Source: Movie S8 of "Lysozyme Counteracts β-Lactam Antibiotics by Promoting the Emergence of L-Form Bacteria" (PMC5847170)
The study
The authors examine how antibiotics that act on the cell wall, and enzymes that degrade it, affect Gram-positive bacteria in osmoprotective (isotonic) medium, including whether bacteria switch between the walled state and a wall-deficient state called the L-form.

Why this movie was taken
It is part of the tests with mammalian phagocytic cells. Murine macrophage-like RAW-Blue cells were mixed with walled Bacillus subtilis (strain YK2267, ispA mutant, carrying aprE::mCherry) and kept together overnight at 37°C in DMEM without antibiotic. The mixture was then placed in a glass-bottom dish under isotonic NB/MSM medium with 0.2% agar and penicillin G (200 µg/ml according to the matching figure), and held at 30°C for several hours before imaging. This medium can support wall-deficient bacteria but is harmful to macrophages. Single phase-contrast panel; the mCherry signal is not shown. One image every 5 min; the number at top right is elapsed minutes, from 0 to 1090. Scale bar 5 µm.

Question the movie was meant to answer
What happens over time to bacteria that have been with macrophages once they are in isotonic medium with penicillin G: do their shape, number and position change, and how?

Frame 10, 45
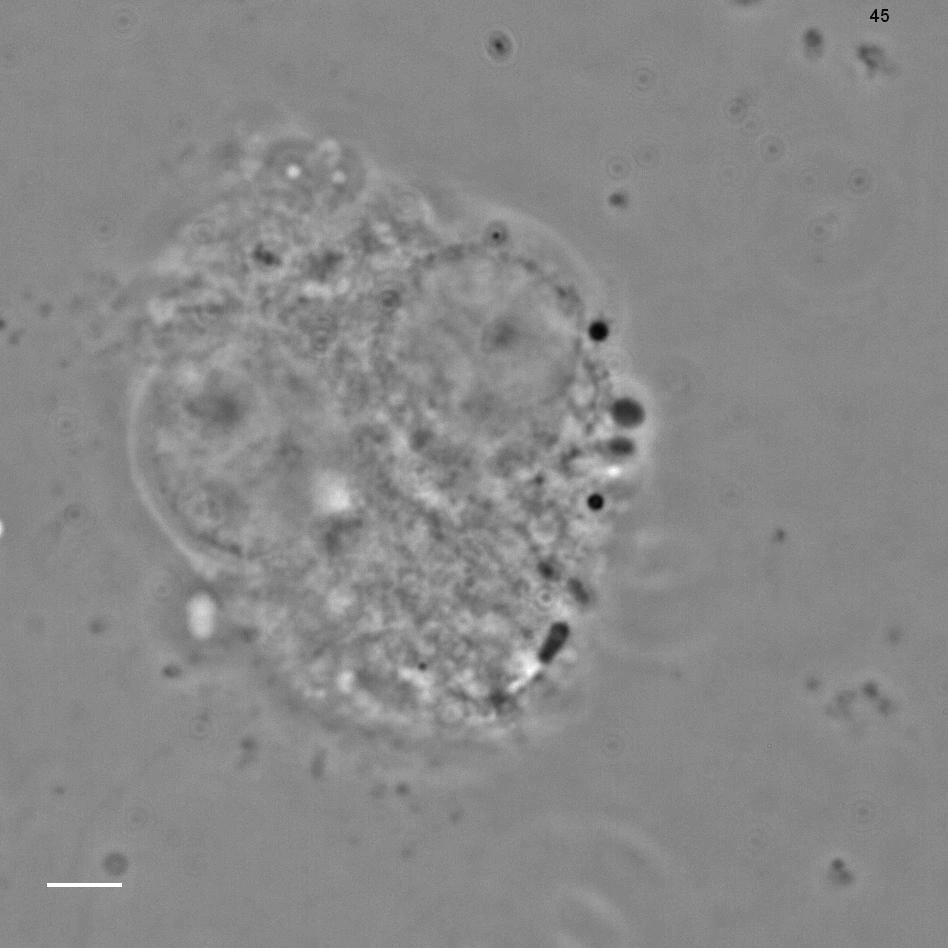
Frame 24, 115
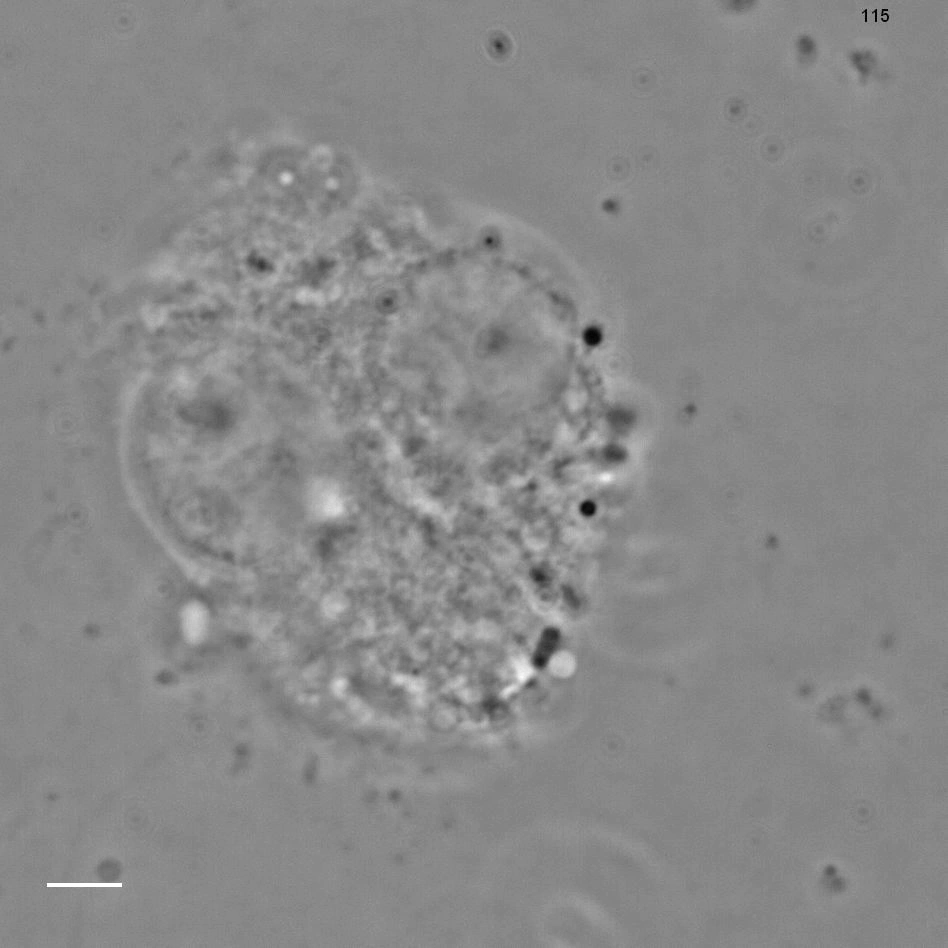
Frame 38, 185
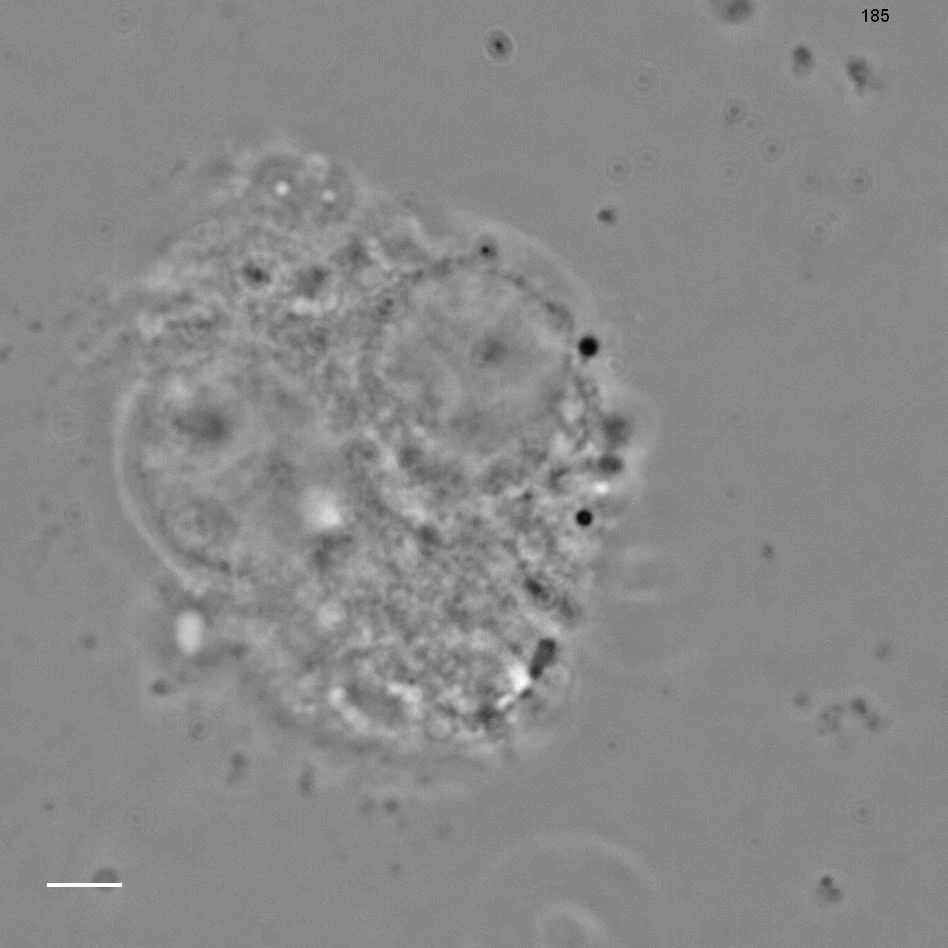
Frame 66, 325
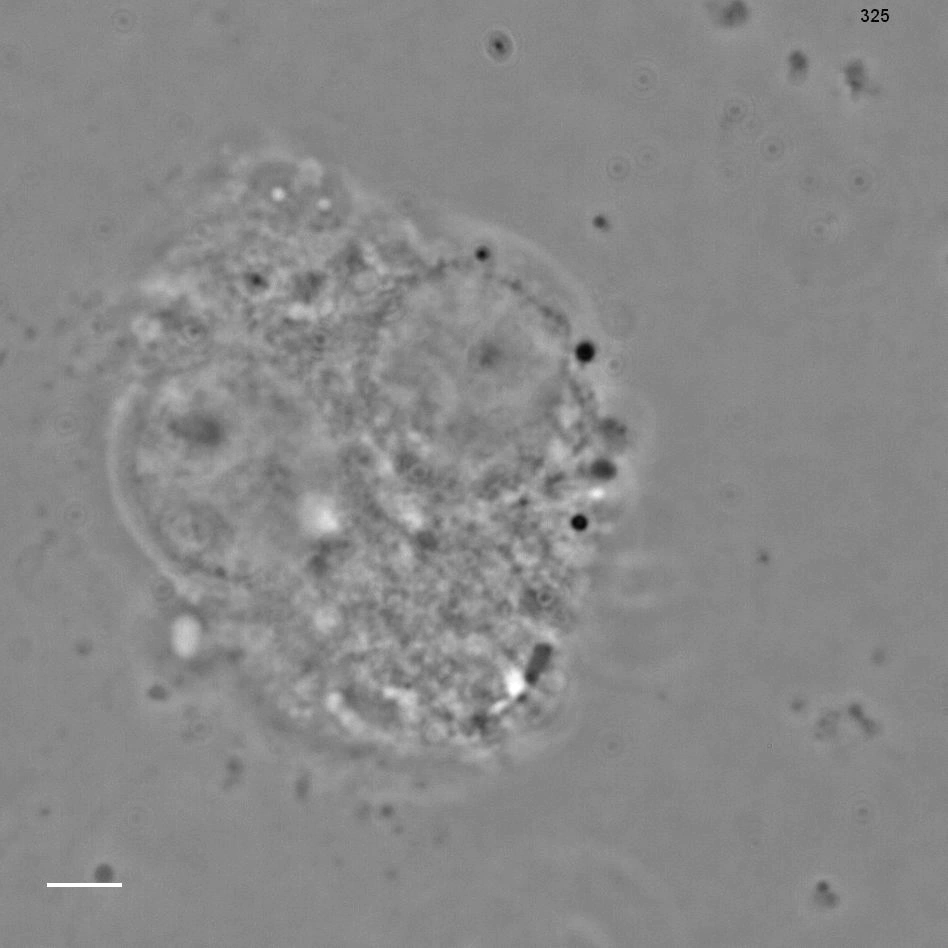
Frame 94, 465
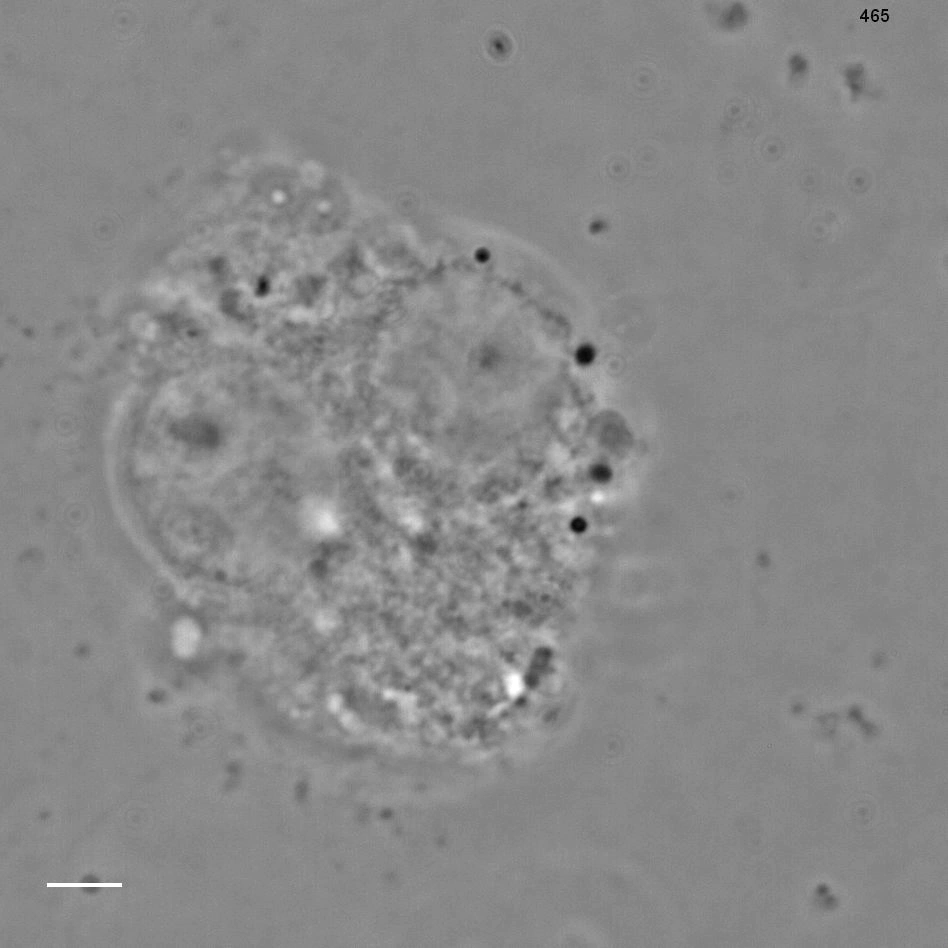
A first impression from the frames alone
A founder that lost much of its density persists, swells and refills before becoming the first proliferating cell. Seen: the sphere loses density abruptly near frames 17-19, stays as an irregular grey patch, becomes a pale rimmed round body by about frame 75, fills in by frame 94, and lobes emerge there by frame 100. Known: wall-less bacteria are fragile, and sudden loss of phase density often means lysis. Inference: a partly leaked cell may have resealed and regrown hours later, so loss of contrast need not mean death. A different, hidden cell rising into the same spot could give the same sequence.

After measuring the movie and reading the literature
Pale bacterium's apparent leak and recovery is unproven
One round bacterium on a dead macrophage suddenly turned pale, and hours later a growing wall-less cell came out of the same spot, but the film cannot show whether it leaked and recovered, merely changed shape or height, or was replaced by a neighbour.

The cell is a round bacterium at the edge of a dead macrophage. Figure 6C arrows it at 0 min and carries the arrow to the outgrowth at 500 and 600 min, so the paper presents it as the first L-form's founder. The reader noticed what the figure skips: in between, this cell nearly disappears.

Three tests would decide what happened: an mCherry series, a z-stack and an impermeant dye. None exists for this movie. What follows is one event in one cell.

The sequence is real. With drift removed, integrated darkness falls from 37.5k at frame 17 to 25.1k at frame 20 and 22.3k at frame 23, while both neighbours measured hold steady. An irregular patch lasts to about frame 58 and fades to 11.3k by frame 82. A pale rimmed body spreads across the spot and reaches 24.9k by frame 97, bigger than the original but never as dark. A bud shows at frames 92-97 and a large lobed body is outside by frame 103.

Leakage and recovery do not follow. Phase darkness here is not a mass measure: all three late cells or groups I measured changed 1.4- to 2.3-fold within 5 to 15 min as they rounded up, with the reference dot steady. One also fell 22% in 15 min and partly came back. Against this, the largest fall was smaller than the founder's, those cells sit in one late cluster, and the founder's area rose only 14%, so simple flattening fits imperfectly. Its edge blurred and its halo moved outward, which suits a height change or a local membrane change. The emerged body also jumps from 6.7k to 22.5k in five minutes while the parent patch stays put, so unseen material was present.

Identity is not secure either. The new outline overlaps the fading remnant, which sits on its rim. Time-0 mCherry shows only a dim diffuse patch near the sphere, beside a bright oblong, with another dim body lower down. Dimness does not prove death. Against replacement, positions agree within a few pixels, and no second cell is resolved there before about frame 60.

Other movies give no strict repeat in five. In C. glutamicum one of two bodies pales and then grows; the other pales for good. The paper already says S. aureus turns pale before growing. B. subtilis opened by an endolysin mostly die.

My judgement: separate cell about 40%, same intact cell 35%, true leak and resealing about 20%. What remains new is small: the founder arrow spans a dip in visible continuity not mentioned in the passages I read.

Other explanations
1. Whole-field focus, drift or exposure: rejected, 2 of 2 neighbours measured did not share the drop. 2. Same intact cell, changed height or shape, 35%: for, blurred edge and expanding halo, reverse pale-to-dark rounding late; against, area rose only 14% and no late cell fell by as much as 33%. 3. Separate cell replaces a dead remnant, 40%: for, new outline overlaps the fading patch, which sits at its upper-left rim (frames 62-78), crowding, bright neighbour and dim bodies in mCherry; against, spatial coincidence, and no second cell is resolved before frame 60. The neighbouring oblong stays in place and darkens (about 15k to 23k, frames 55-70), so it did not itself move into the spot. 4. True leak, resealing and regrowth, 20%: for, abrupt loss with sharp neighbours, irregular remnant, same place; against, remnant keeps fading to frame 82 with no recovery for over five hours, no dye or mCherry series; walled B. subtilis opened by an endolysin mostly die (PMC5589764). 5. Expanding halo as a lysed or host-membrane blister: cannot be separated from diffraction.

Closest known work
Nearest, opened: PMC5847170 (the source), same cell arrowed as founder and S. aureus paling before L-form growth stated; what is left as new is only the unreported dip of this one cell between 0 and 500 min. Opened: PMC5589764, B. subtilis opened by prophage endolysin become ghosts or take up SYTOX green and mostly die; walled cells, opposite outcome. Abstract only: PMC3368840 and PMC5123018 (Listeria L-form internal and external vesicles as viable progeny, a possible route for a pale mother), PMC4033035 (Listeria L-forms sometimes persist in phagocytes), PMC7264237 (enlarged protoplasts gain vacuoles). No paper on an L-form leaking, resealing and regrowing was found in 7 searches of titles and abstracts, which is weak evidence of absence.

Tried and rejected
Stage drift: registered and rejected. Global focus or exposure: rejected by dot and oblong. Integrated phase deficit as dry mass: rejected by 3 of 3 late cells or groups, with the limit that falls there reached only 22%. Halo radius as proof of lysis: ambiguous. Particles near the sphere at frames 18-26 as released contents: similar particles pass at frames 8-17, before the loss. mmc7 as a firm repeat: rod in the box, different species, and the second body did not recover.

